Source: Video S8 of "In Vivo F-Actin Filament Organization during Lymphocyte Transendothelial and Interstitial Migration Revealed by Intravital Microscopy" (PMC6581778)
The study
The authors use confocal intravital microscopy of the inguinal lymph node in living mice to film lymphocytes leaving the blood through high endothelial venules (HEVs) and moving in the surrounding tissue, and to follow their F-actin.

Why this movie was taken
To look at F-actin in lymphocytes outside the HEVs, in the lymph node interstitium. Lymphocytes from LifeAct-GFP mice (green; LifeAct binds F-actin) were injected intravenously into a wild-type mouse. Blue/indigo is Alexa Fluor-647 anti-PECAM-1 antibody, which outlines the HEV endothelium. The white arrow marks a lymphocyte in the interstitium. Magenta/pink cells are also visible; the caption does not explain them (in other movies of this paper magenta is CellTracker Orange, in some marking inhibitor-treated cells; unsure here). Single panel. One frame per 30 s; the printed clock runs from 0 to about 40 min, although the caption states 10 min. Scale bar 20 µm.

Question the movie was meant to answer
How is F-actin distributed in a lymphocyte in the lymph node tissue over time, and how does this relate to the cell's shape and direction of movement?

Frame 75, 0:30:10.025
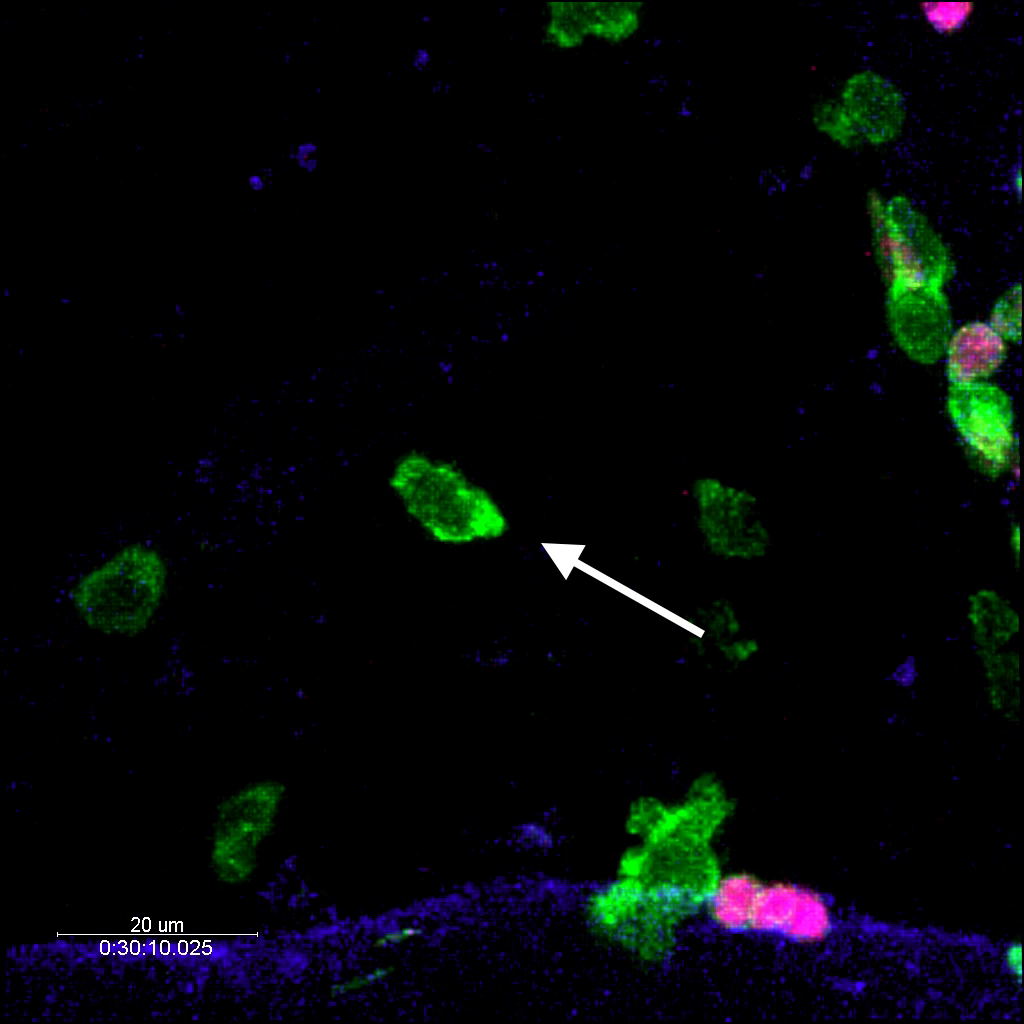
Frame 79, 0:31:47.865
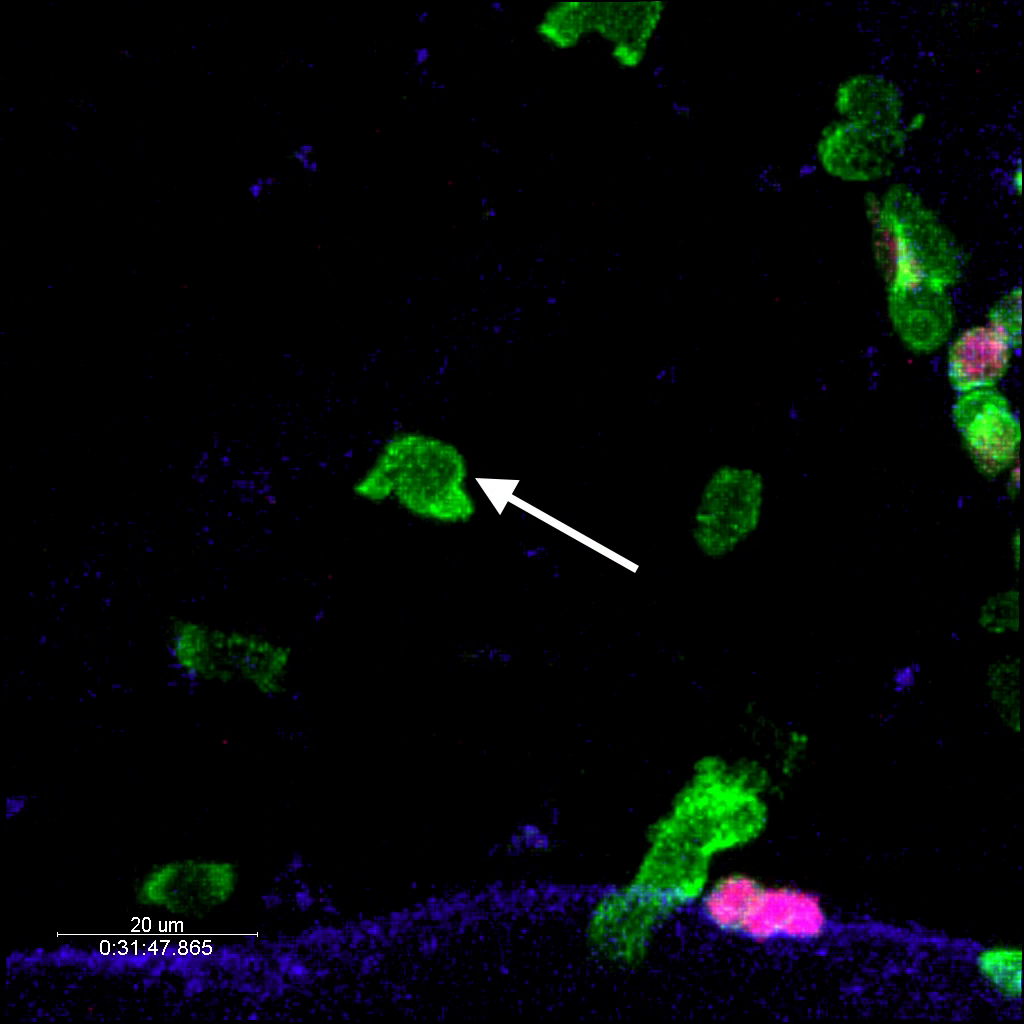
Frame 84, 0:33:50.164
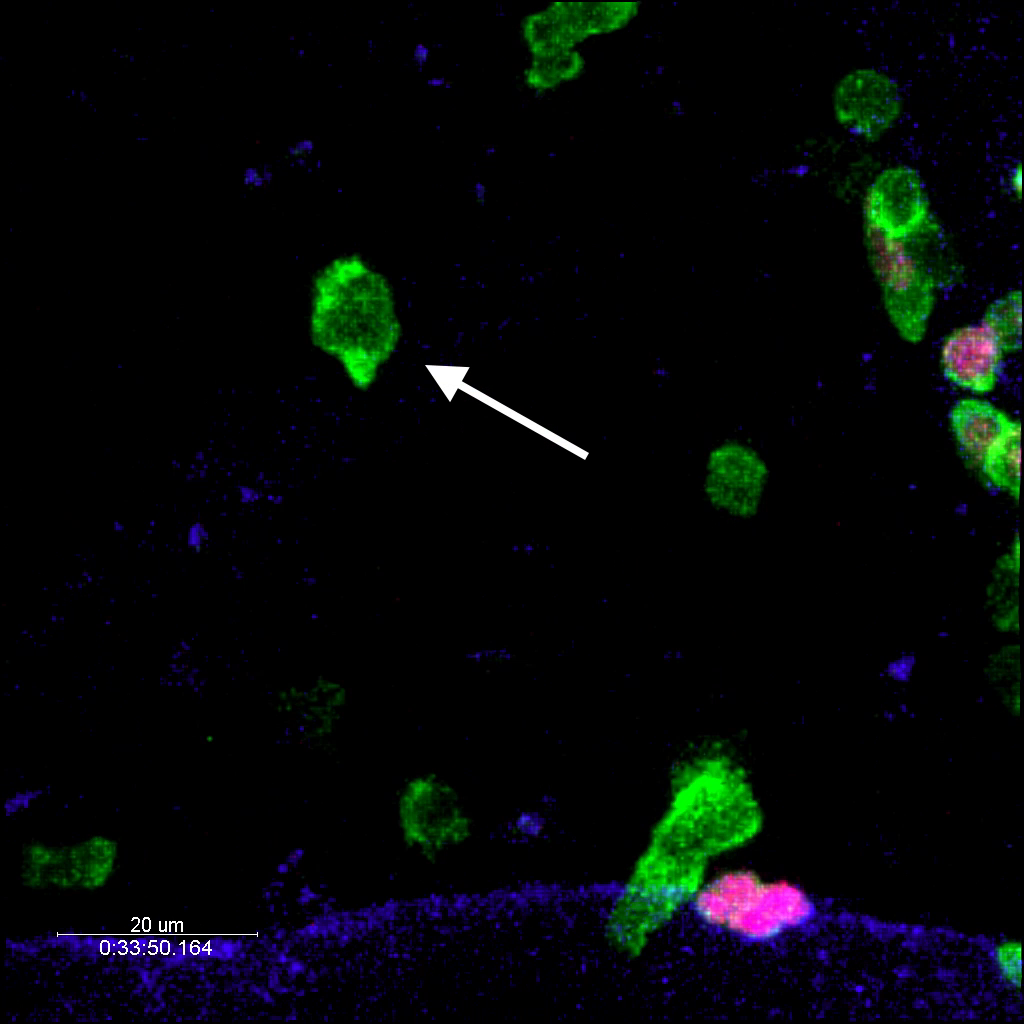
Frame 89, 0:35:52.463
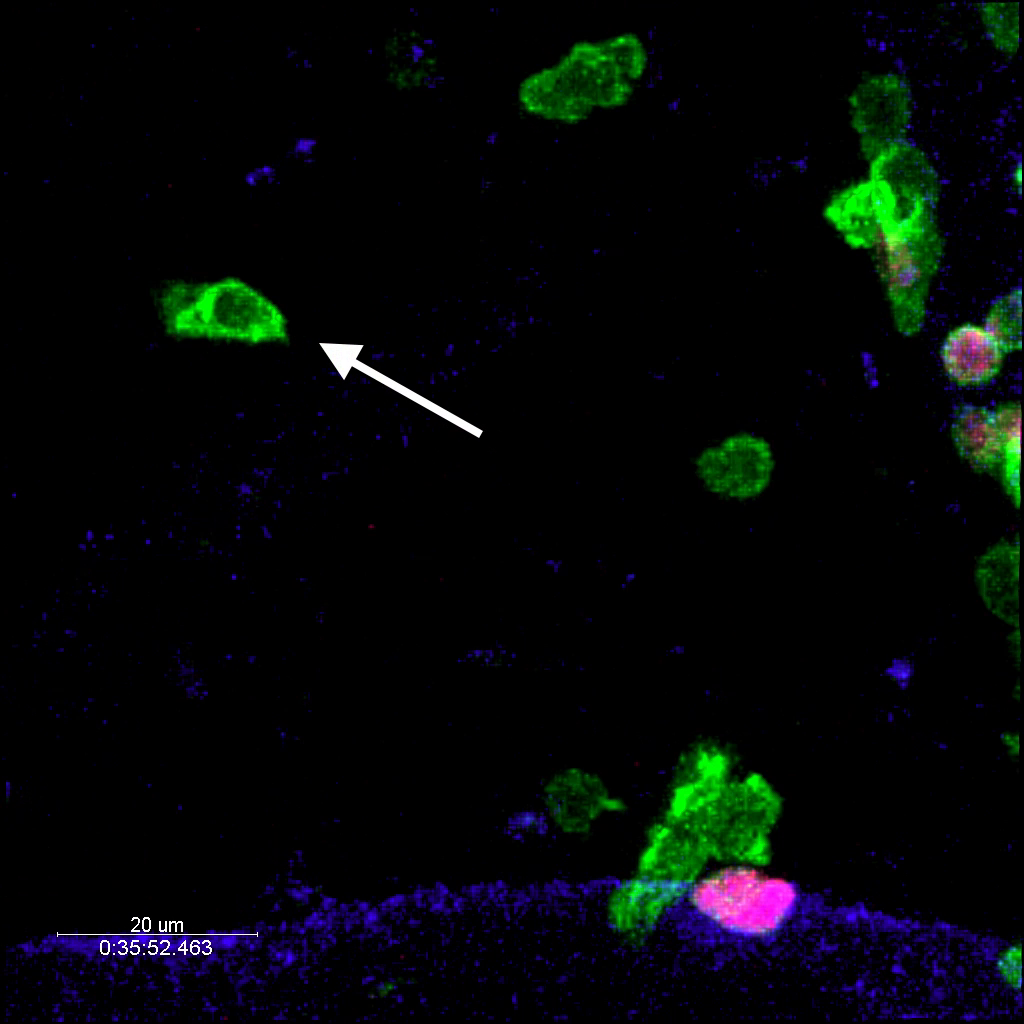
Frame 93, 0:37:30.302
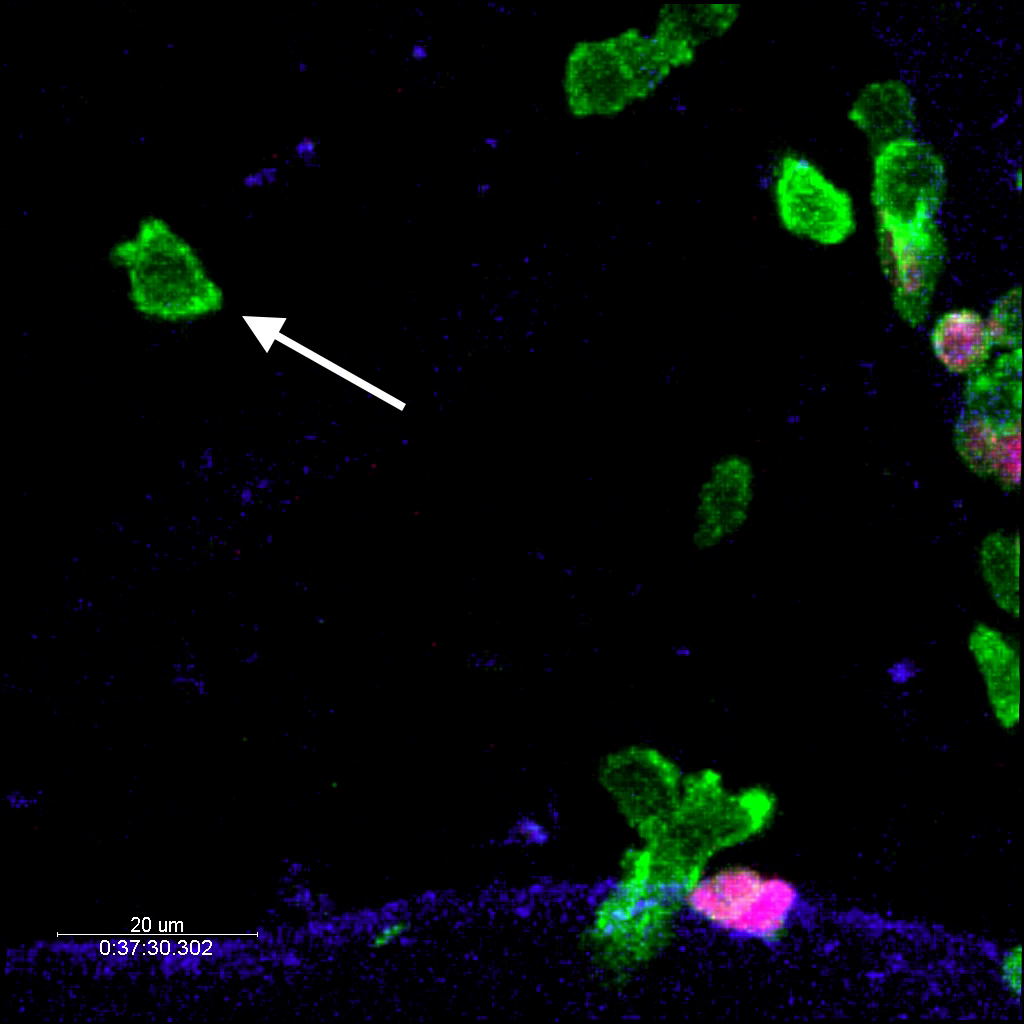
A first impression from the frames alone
Interstitial lymphocytes converge on the exit site from the tissue side, then LifeAct area shifts toward the vessel. Seen: two dim interstitial lymphocytes appear separately and both move to the column. One enters focus above it around frames 74-75, reaches its outer tip by frames 79-80 and is no longer separate by frame 83. The other comes into focus around frame 80, moves along the wall from frames 83 to 91, and meets or overlaps the column at frames 93-94. Afterwards (frames 97-100) the tissue-side lobes shrink and the vessel-side part grows. The notes treat the column mainly as cells leaving the blood. Inference: the site may attract cells from the tissue (chemokine or contact cue), so the column may be partly made of arrivals, and inward (reverse) movement through the wall is possible. Two cells could also converge by chance, and the arrivals could have left focus.

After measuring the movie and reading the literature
Tissue lymphocytes meet a vessel-exit cluster; re-entry unshown
In one mouse lymph node movie, one of two white blood cells approaching from the tissue visibly touches a cluster of cells straddling a vessel wall and the other fades from view beside it, but neither attraction to the site nor movement back into the vessel is shown.

What cannot be tested comes first: there is no z-stack, no single-cell label and no lumen marker here, and I ran no random-walk null. The movie therefore cannot say why cells approach, or which cells cross the wall.

Lymphocytes enter a lymph node by crossing the wall of high endothelial venules and may linger beside it. Here a LifeAct cluster, probably several cells, straddles the wall. The first reader saw two dim tissue cells come to it, then LifeAct area shift to the vessel side, and suggested attraction and perhaps movement back into the vessel.

Both cells approach in x-y, but only one of two visibly touches. Only 55 of the 100 frames are distinct, about 45 s apart. Cell A is clearest at frame 77, reaches the flank at 80, then fades beside the column and is gone by 84, more like leaving the imaged depth than merging. Cell B comes into focus at 80, travels along the wall, points a protrusion at the column at 89 and touches it in image 93. Its dim lobe is still tissue-side in 95. The outline averages 15,213 px before and 15,976 after; integrated green falls slightly. Overlap in projection could hide a joined cell. None of the two is seen to cross.

The vessel-side shift is real, 4,921 px at frame 91 to 9,903 at frame 100. Three earlier rises in the vessel-side fraction (frames 16-31, 49-64, 71-75) came before B's contact, so arrivals are not needed. Against this, the final rise is the largest since frame 49, is sustained, and coincides with B's contact; the earliest rise occurred in a smaller cluster.

Is the site attractive? Three tracked cells came within 130 px, counting the marked cell, which turned away; 11 other wall points had one to four. Late movement toward the site (+6.2 px per step, four cells) was second highest of 12 points, behind its neighbour at +10.0, while the left wall was negative. Attraction is neither shown nor excluded.

The paper plots only the marked cell from this movie (Fig. 5A) and describes dynamic HEV pockets (Fig. 4E). I did not see the supplementary figure pages. The nearest paper I opened, PMC9715433, reports shared outward exit hot spots and long perivascular dwell. What remains new is one tissue cell touching such a cluster, once.

Conclusion: chance encounter plus redistribution within the cluster is the best reading, about 60%; attraction about 20%; reverse passage about 4%.

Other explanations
1. Local attraction of tissue cells (chemokine, dendritic cell or contact), about 20%. For: two arrivals in about 12 min, B's protrusion at 89, late movement toward this stretch of wall. Against: 3 approaches, not more than elsewhere; the neighbouring point scores higher; the marked cell turned away. Not excluded.
2. Reverse passage of a tissue cell into the wall or vessel, about 4%. For: vessel-side growth coincides with B's contact. Against: B's lobe is still tissue-side in 95 when the vessel side has already grown to 9,233 px; earlier rises occurred without contact. 0 of 2 cells seen to cross.
3. New cells arriving in the vessel-side part from the blood or from another depth, about 10%. For: the view cannot separate them, and cells reached this site from the vessel side earlier (frames 36-44). Against: tissue-side area falls as vessel-side rises; no separate arriving vessel-side cell seen in 91-100.
4. Other or unresolved, including drift, focus or wall-fit error, about 6%. Repeats were removed, drift was small, the wall was refitted, but axial drift was not measurable.

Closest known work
Nearest opened: PMC9715433 (read in parts): T and B cells leave HEVs through shared hot spots in the reticular-cell sheath, preferentially those covered by CD11c+ dendritic cells, after a perivascular dwell of 21±18 min (T) and 30±22 min (B). Same: several cells at one site, long dwell beside the wall. Differs: outward traffic; my word search for reverse, re-entry and return found nothing relevant. PMC6581778 (opened): same movie, dynamic pockets and wandering interstitial cells; tissue-side arrivals not described in the parts read. Mionnet et al. 2011 (PMC3234668): not opened, a lead only. Left as new: one tissue cell touching such a cluster in x-y, once.

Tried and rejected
Site-specific approach against 11 other wall points: inconclusive, few shared cells. Lasting gain in outline or signal as a test of joining: outline gain within scatter, signal lower; weak test because of projection. Repeats, in-plane drift and wall-fit as the cause of the shift: judged unlikely. Automatic tracks swapped identity where cells met and were blinded by the arrow mask, so both arrivals were checked by eye. Searches on return toward HEVs, reverse passage and pockets gave no matching report; not proof of absence. Not run: random-walk null and tracking in the other movies.

